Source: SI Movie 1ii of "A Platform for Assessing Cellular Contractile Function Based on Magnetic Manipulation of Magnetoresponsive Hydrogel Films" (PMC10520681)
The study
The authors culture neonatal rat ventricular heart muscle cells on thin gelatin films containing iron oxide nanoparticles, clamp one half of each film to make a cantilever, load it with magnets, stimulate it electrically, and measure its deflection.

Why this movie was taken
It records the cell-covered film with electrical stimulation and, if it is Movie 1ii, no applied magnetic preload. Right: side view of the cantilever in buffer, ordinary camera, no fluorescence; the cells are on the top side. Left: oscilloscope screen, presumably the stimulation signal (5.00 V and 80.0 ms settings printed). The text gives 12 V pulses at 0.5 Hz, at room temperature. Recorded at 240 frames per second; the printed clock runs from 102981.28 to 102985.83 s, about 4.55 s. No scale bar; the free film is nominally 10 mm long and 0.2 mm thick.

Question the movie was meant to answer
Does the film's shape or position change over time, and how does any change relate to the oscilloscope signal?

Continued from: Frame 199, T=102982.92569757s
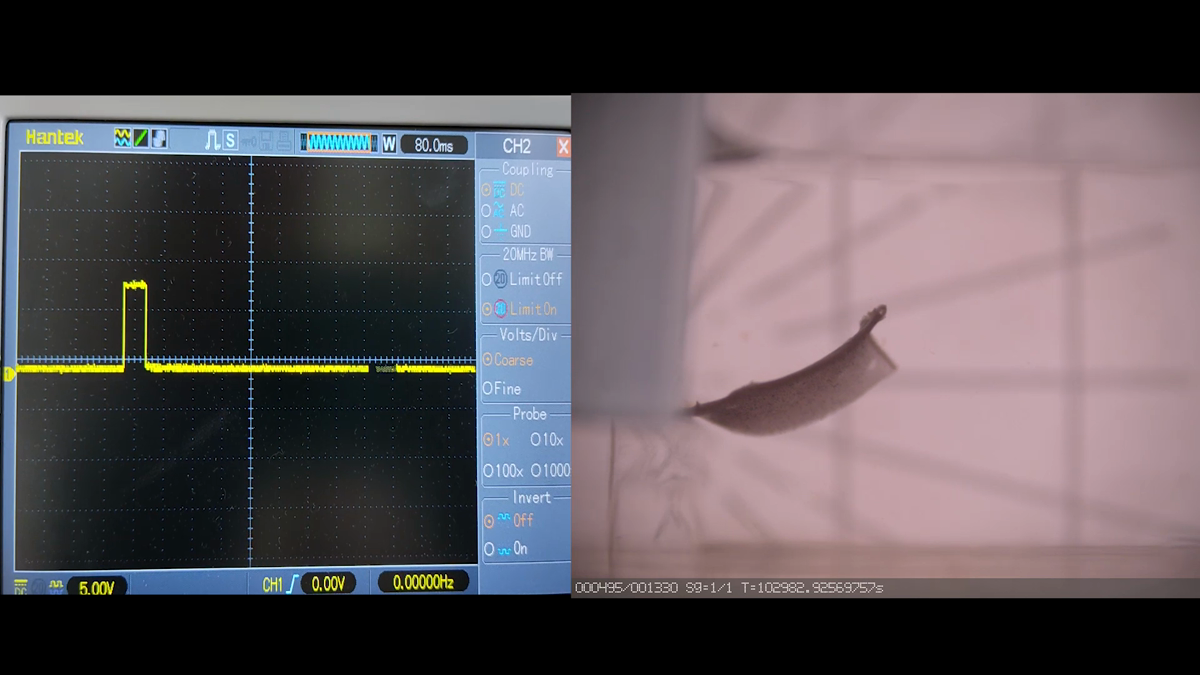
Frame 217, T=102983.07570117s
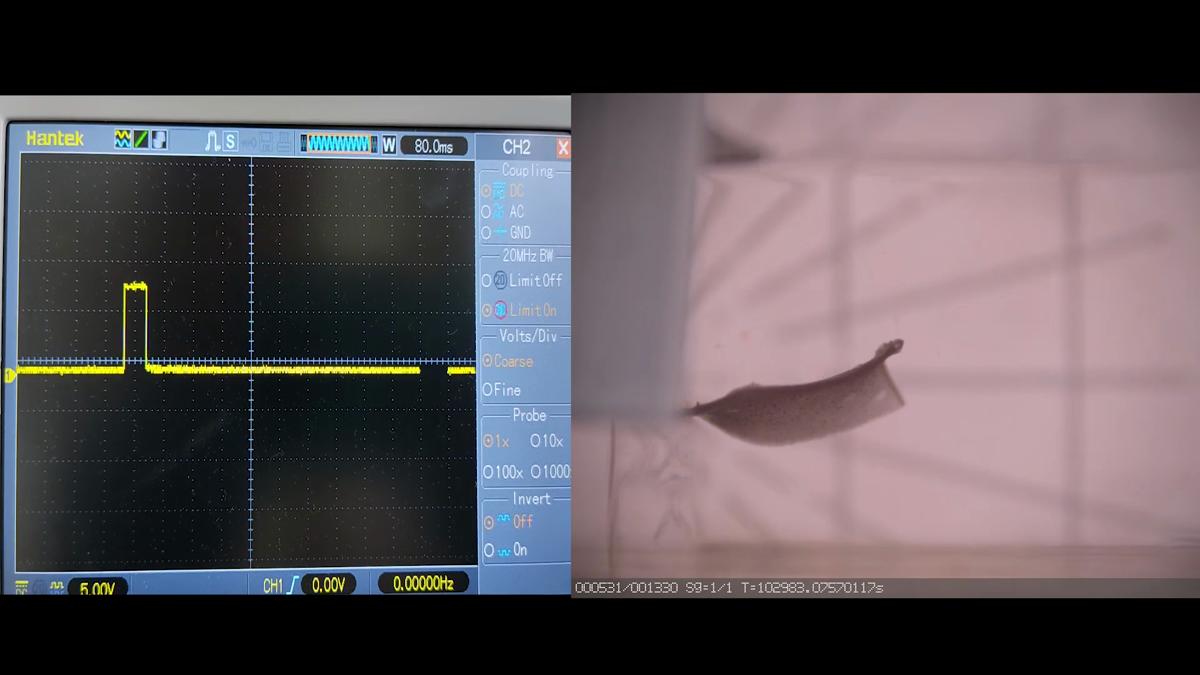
The heart muscle cells continue relaxing after their second twitch, and the gelatin unbends the film at a steady pace. Over 0.15 s the free end drops at a nearly constant rate and drifts away from the clamp, so the speeding-up after the peak has ended and no final slowing has begun. This steady phase also followed the first peak, so relaxation as well as the rise appears to repeat. That favours cross-bridge force fading at a reproducible rate, probably set by calcium removal and myosin detachment, with film elasticity and buffer drag shaping the motion.

The oblique face widens again, consistent with untwisting. The film remains concave on its cell side, so residual force and built-in curvature are still not separable.

The newly written trace stays at baseline; the displayed pulse is the one that preceded this twitch, about 0.8 s ago. No stimulus accompanies the descent, and the cells have not begun a third beat.

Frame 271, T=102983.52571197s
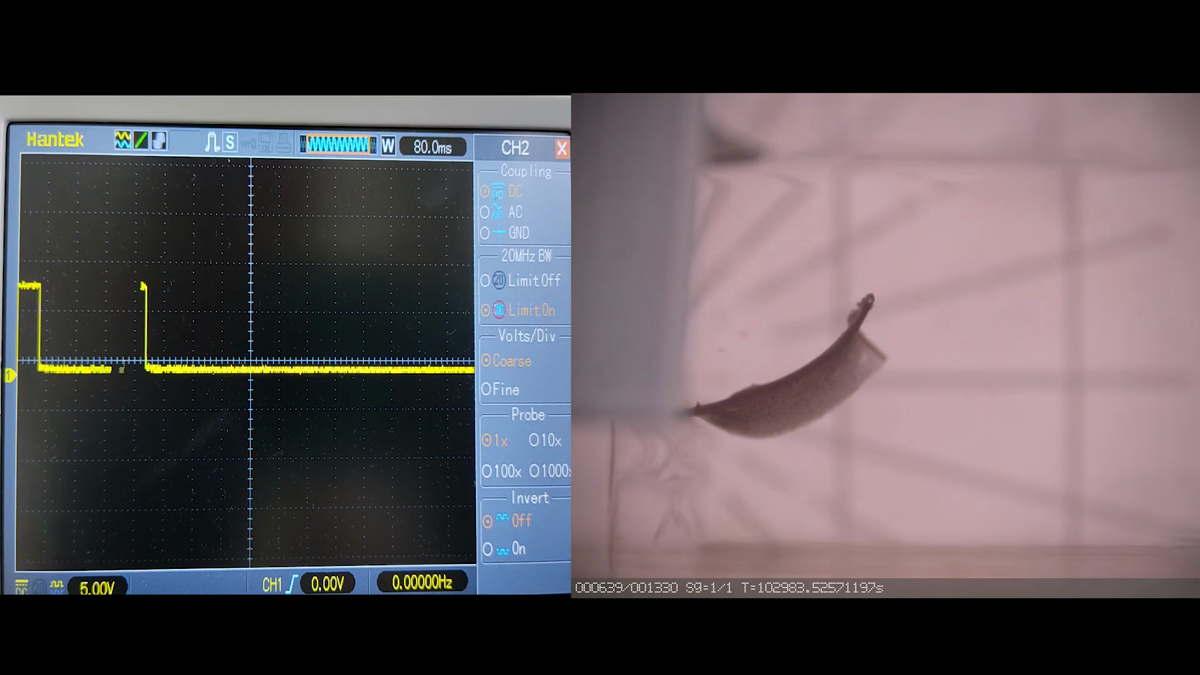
The heart muscle cells finish relaxing and launch a third coordinated twitch. The film's fall ends first at its free end: the tip reaches its low point near 983.22 s and turns upward, while the midsection sinks until about 983.28 s and the near-clamp part until about 983.32 s. The near-clamp part again drops several times faster as the tip turns, which fits a new pull that lifts the free end and presses the base down against buffer drag, although distal cells may also activate earlier. A new pulse is on the trace by 983.24 s, so which comes first cannot be resolved here. The climb is slow at first, then fast, and is losing speed by the end without a peak.

The trace is back at baseline by about 983.31 s, yet about nine-tenths of the climb follows. Calcium is probably still binding troponin and recruiting cross-bridges after the trigger has gone. The oblique face widens toward the low point, then narrows again with the rise.

Three pulse-paired beats, each about 1 s apart, make pacing much likelier than a coincident spontaneous rhythm, although no skipped or shifted pulse has tested this. Each twitch appears to begin as the film nears its low point, so the cells have little pause for complete mechanical rest.

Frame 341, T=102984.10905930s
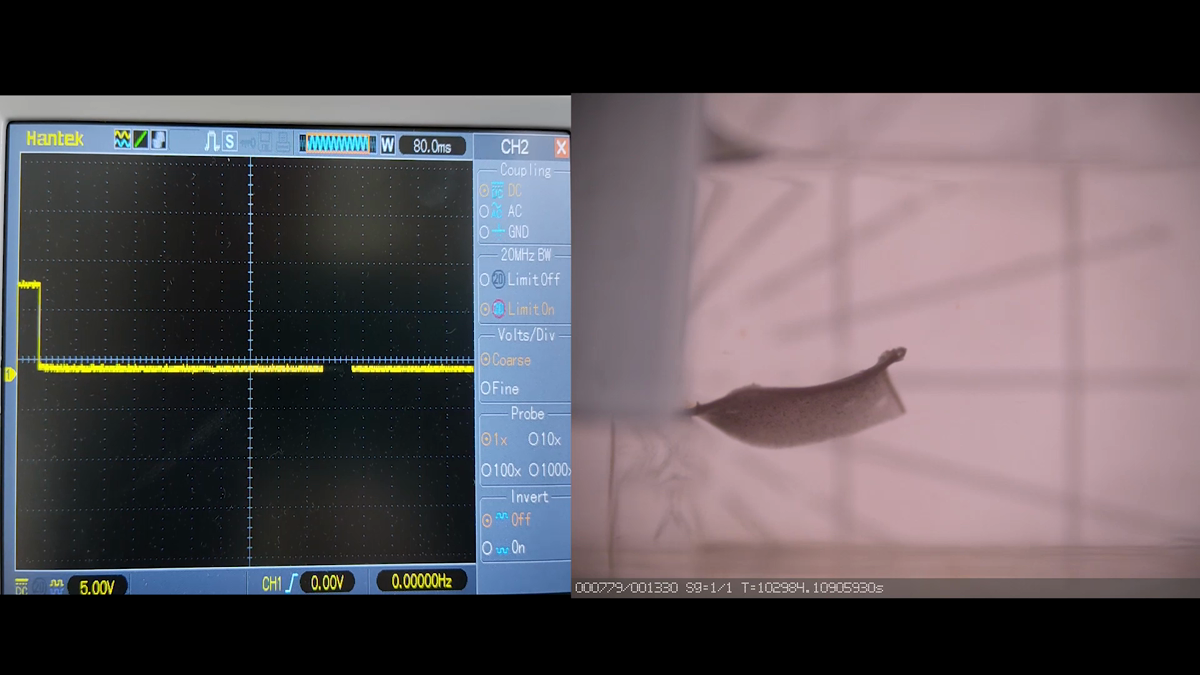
The heart muscle cells complete the rise of their third twitch, pass its peak and relax, so the gelatin again recoils away from the cell side. The film's free end gains most of its remaining height by 983.63 s, stands at nearly the same height at 983.72 s, then drops and swings outward. Its descent gathers speed until about 983.9 s and then stays nearly steady, with no final slowing yet.

The peak falls near 983.67 s, again about 0.4 s after the apparent pulse onset, while the trace remains at baseline. A third matching lag supports a stimulus that only starts each twitch, leaving the cells' calcium handling and cross-bridge kinetics, together with film mechanics, to time its end.

The oblique face widens as the film falls, so the apparent twist unwinds too. The part near the clamp is now almost straight, with the remaining concavity mostly toward the free end; that could reflect built-in shape or unequal residual cell tension.

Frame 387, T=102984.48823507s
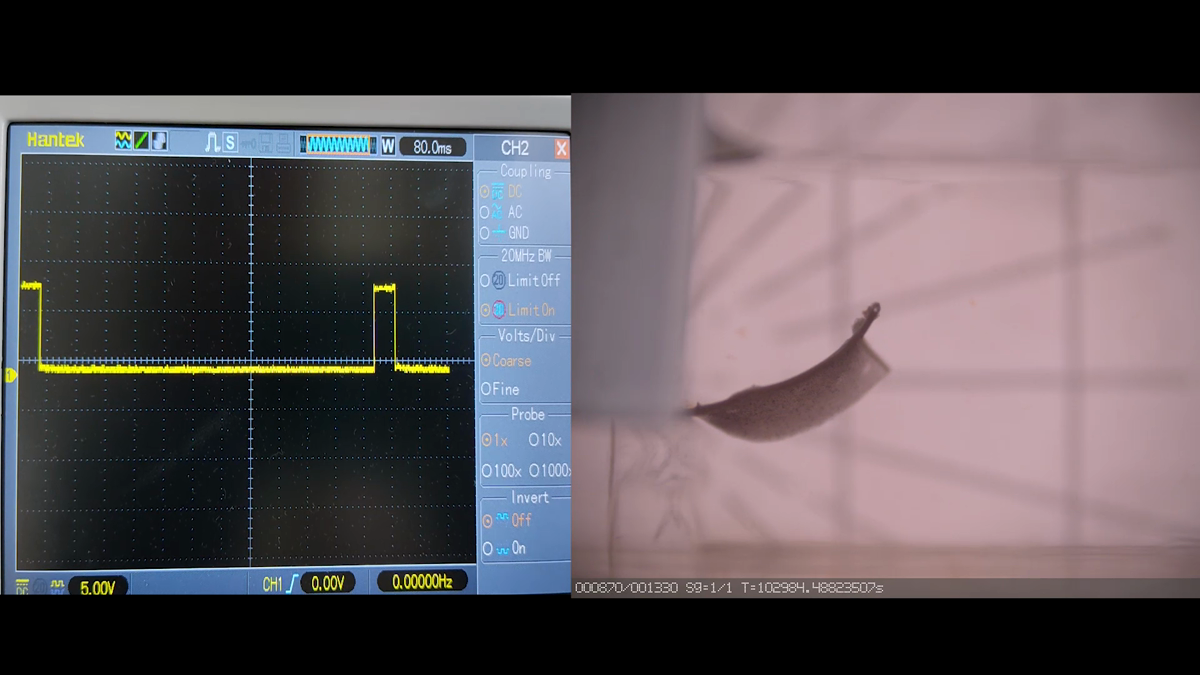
The heart muscle cells finish their third relaxation and launch a fourth coordinated twitch, again with a new pulse. The film's tip stops falling near 984.22 s and then turns upward, while the midsection sinks until about 984.27 s and the near-clamp part until about 984.32 s. The pulse is first displayed at 984.24 s, already partly written, so its onset and the tip's turn nearly coincide and their order cannot be resolved. This repeats the tip-first turn of the earlier beats.

The climb speeds up strongly to about 984.42 s, then eases slightly with no peak. Nearly nine-tenths of it follows the trace's return to baseline, seen by 984.31 s, so cross-bridge recruitment probably continues on calcium already in the cytosol. The film steepens most beyond its near-clamp portion, and the oblique face widens then narrows with the fall and rise.

Four pulse-matched beats about 1 s apart show regular one-to-one capture, if the panels are synchronized. The cells again restart without visible rest, so residual tension may persist between beats.

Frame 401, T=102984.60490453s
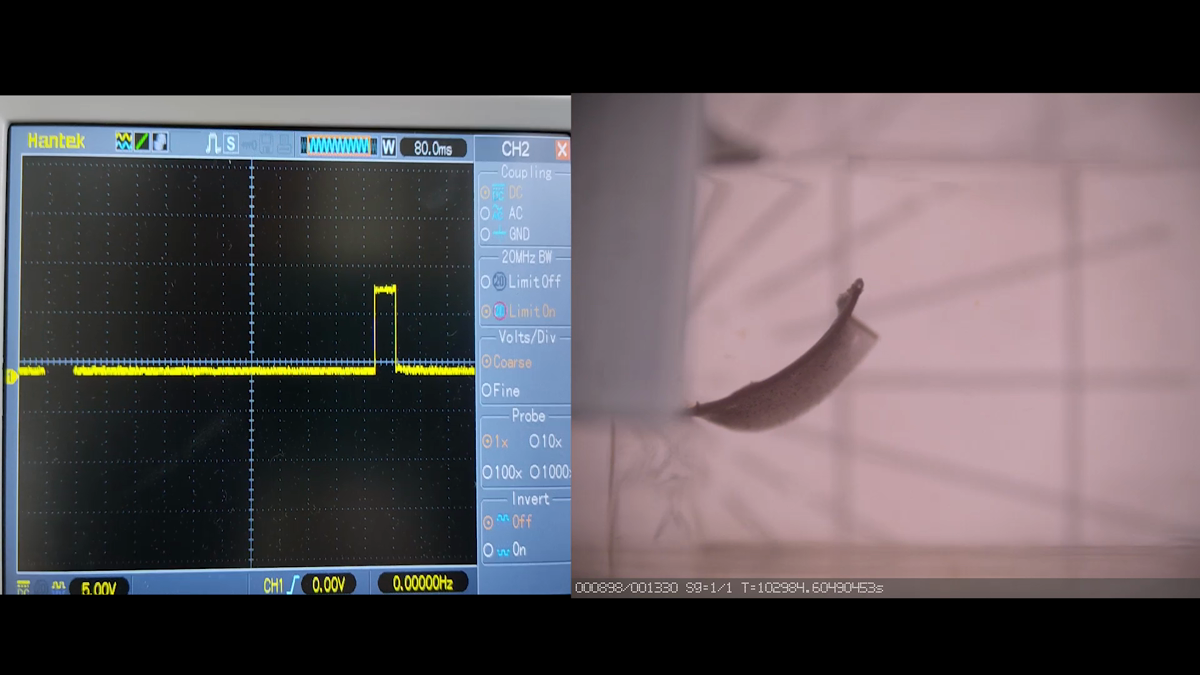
The heart muscle cells are still shortening in their fourth twitch, but gelatin recoil is catching up with their pull. The film's free end keeps rising and drawing back toward the clamp. Over this 0.12 s its upward speed and its speed along the path both fall to about two-fifths, so the slowing is not just the geometry of a steeper film. It has not stopped or reversed, so the peak is not yet reached.

Close to 0.4 s after the apparent pulse onset, this matches the stage at which earlier beats slowed just before peaking. Calcium is probably nearing or past its peak, adding fewer cross-bridges as sarcomeres shorten and the film stiffly resists further bending.

The trace stays at baseline, and the pulse that disappears is old. The lower edge of the free end lifts more than the curled tip and the oblique face narrows, as in earlier rises.

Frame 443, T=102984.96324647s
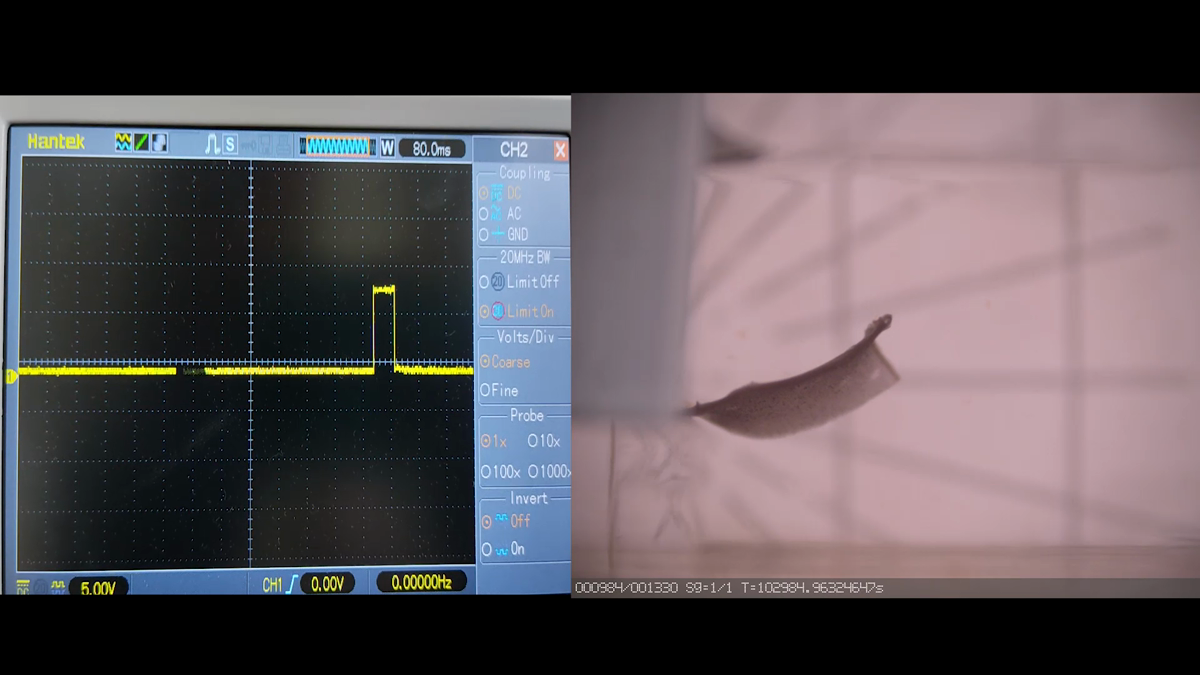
The heart muscle cells reach the peak of their fourth twitch and start to let go, so the gelatin's stored bend pushes the film back out. The free end gains only a little height by 984.66 s, has just turned downward by 984.73 s, then falls and swings away from the clamp. The tip is still speeding up at the end, while the lower corner of the free end has reached a nearly steady fall.

The turn again comes about 0.4 s after the apparent pulse onset, with the trace flat at baseline, so a fourth beat ends without any stimulus change. Similar lags across four beats suggest that calcium handling and cross-bridge kinetics recover enough within each cycle to time the next twitch similarly; they do not show equal force. The gradual release probably reflects calcium leaving troponin as SERCA and the sodium-calcium exchanger clear it.

The lower corner drops further than the curled tip and the oblique face widens, so the apparent twist unwinds with relaxation.

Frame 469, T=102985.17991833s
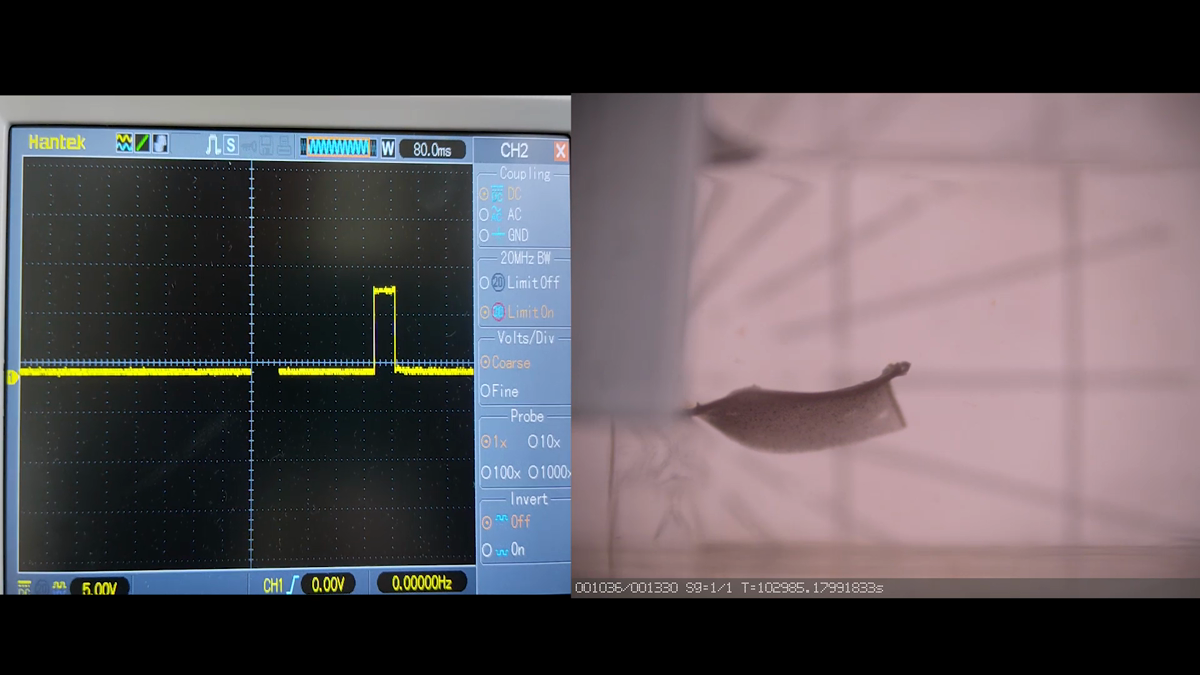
The heart muscle cells continue their fourth relaxation and come close to its end. The gelatin unbends the film at an even pace for about 0.13 s, then more slowly: over the last 80 ms or so the tip and the lower corner both start to lose speed, as at the end of previous falls. The outward swing fades too, largely because the tip of a flatter film moves mostly downward.

About 0.5 s past the peak, this long even descent again suggests that cross-bridges are lost gradually, with buffer drag possibly contributing, while the final slowing fits a nearly spent elastic bend. Calcium clearance is probably well advanced, but deflection alone cannot show that.

The near-clamp part is almost straight again, leaving most of the concavity toward the free end, and the oblique face widens. This repeats the third beat's shape, so the unequal curvature is reproducible, whatever its cause. The trace stays at baseline nearly 1 s after the last pulse onset; the cells have not started a fifth twitch.

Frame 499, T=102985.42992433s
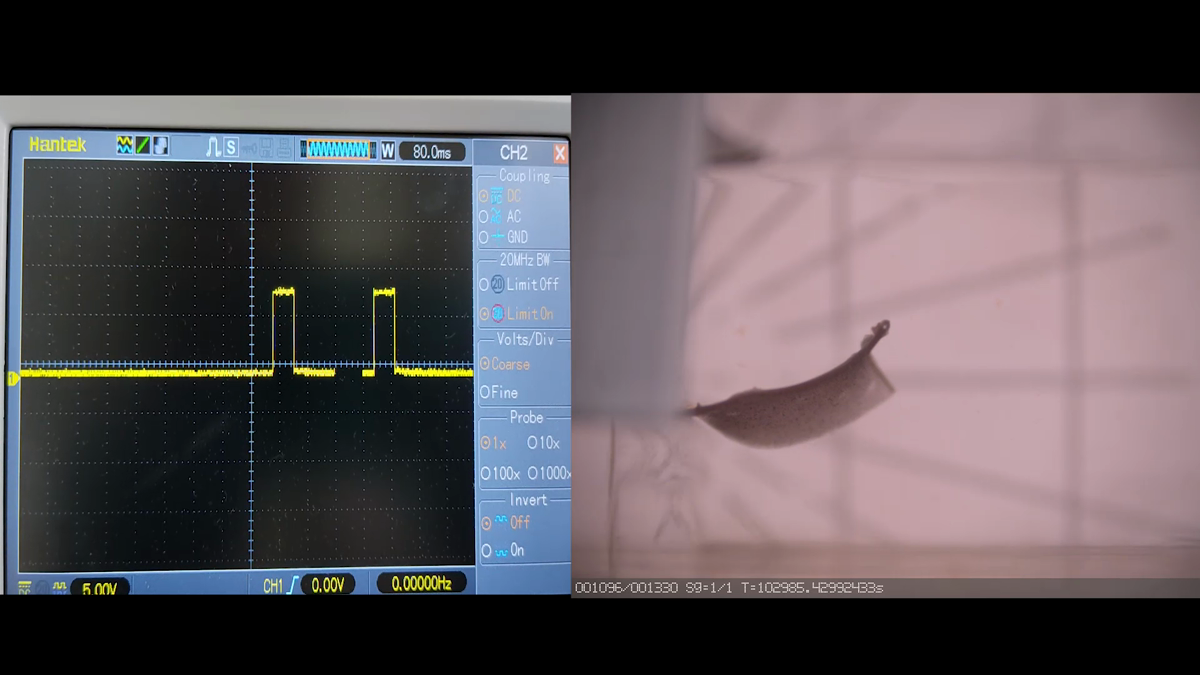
The heart muscle cells end their fourth relaxation and launch a fifth twitch with a fifth pulse. The tip reaches its low point near 985.21 s and has turned slightly upward by 985.26 s, while the midsection sinks until about 985.27 s and the near-clamp part until about 985.31 s. As the tip turns, the near-clamp part sinks several times faster, so leftover recoil alone is a poor explanation. A new pull that lifts the free end and presses the base down against buffer drag would do this; distal cells pulling earlier would also fit. The same sequence opened the three previous twitches.

The pulse is first displayed at 985.27 s, already partly written, so it began nearer 985.2 s. The scope image advances in steps, so the tip's turn and the pulse coincide within error, and the movie does not show that the cells fired first. The trace is back at baseline by about 985.34 s, and most of the climb follows at a faster, then steadier pace with no peak. Calcium is probably still recruiting cross-bridges after the field ends. The midsection then lifts and the oblique face narrows again.

Five beats paired one-to-one at about 1 s intervals strengthen the case for pacing, though a sustained spontaneous rhythm near that rate is still untested.

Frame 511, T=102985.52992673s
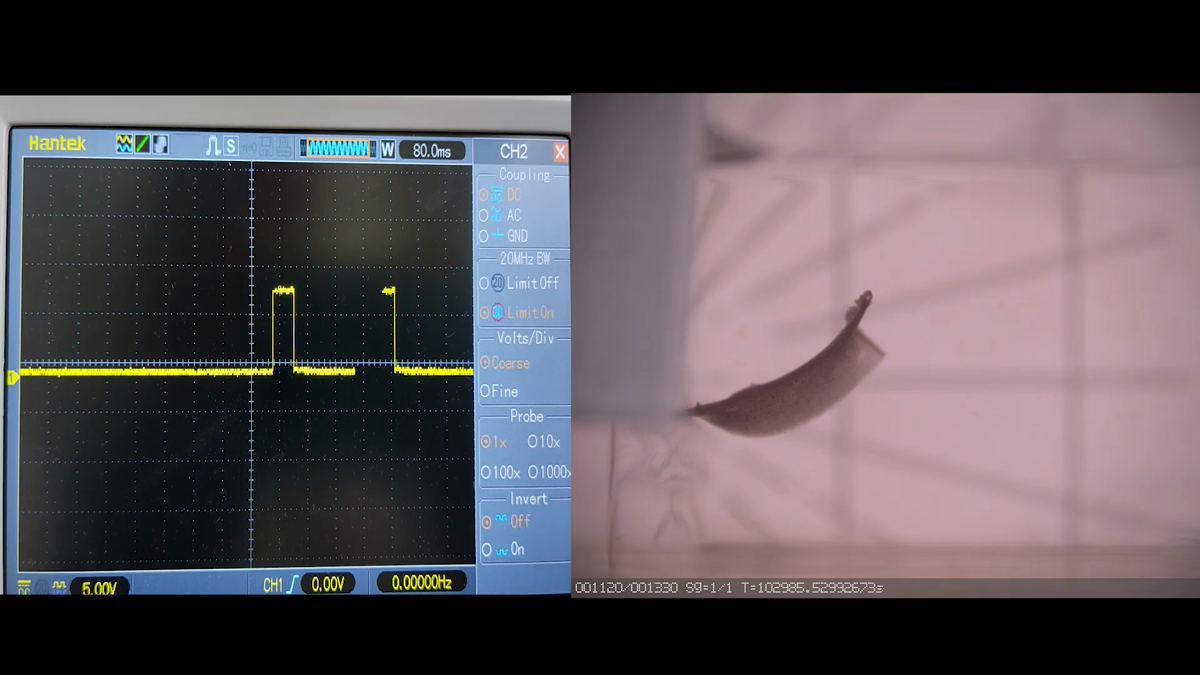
The heart muscle cells are still shortening in their fifth twitch, now against growing resistance from the bent gelatin. Over this 0.1 s the curled tip keeps rising and drawing back toward the clamp, while its speed falls by roughly a quarter to a third, with no stop or reversal. Speed along its path falls too, so a steeper film does not explain all of the slowing. Cross-bridges are probably still being recruited, but their net gain is shrinking relative to elastic recoil and drag.

The midsection lifts and the lower corner of the free end climbs further than the tip, narrowing the oblique face. The apparent twist therefore builds with contraction again.

The new trace stays at baseline; the pulse being erased is old. About 0.27 s after the apparent pulse onset, the cells are at the same slowing, pre-peak stage as in earlier beats. A turn near 985.66 s would extend the 0.4 s pattern, but it has not happened yet.

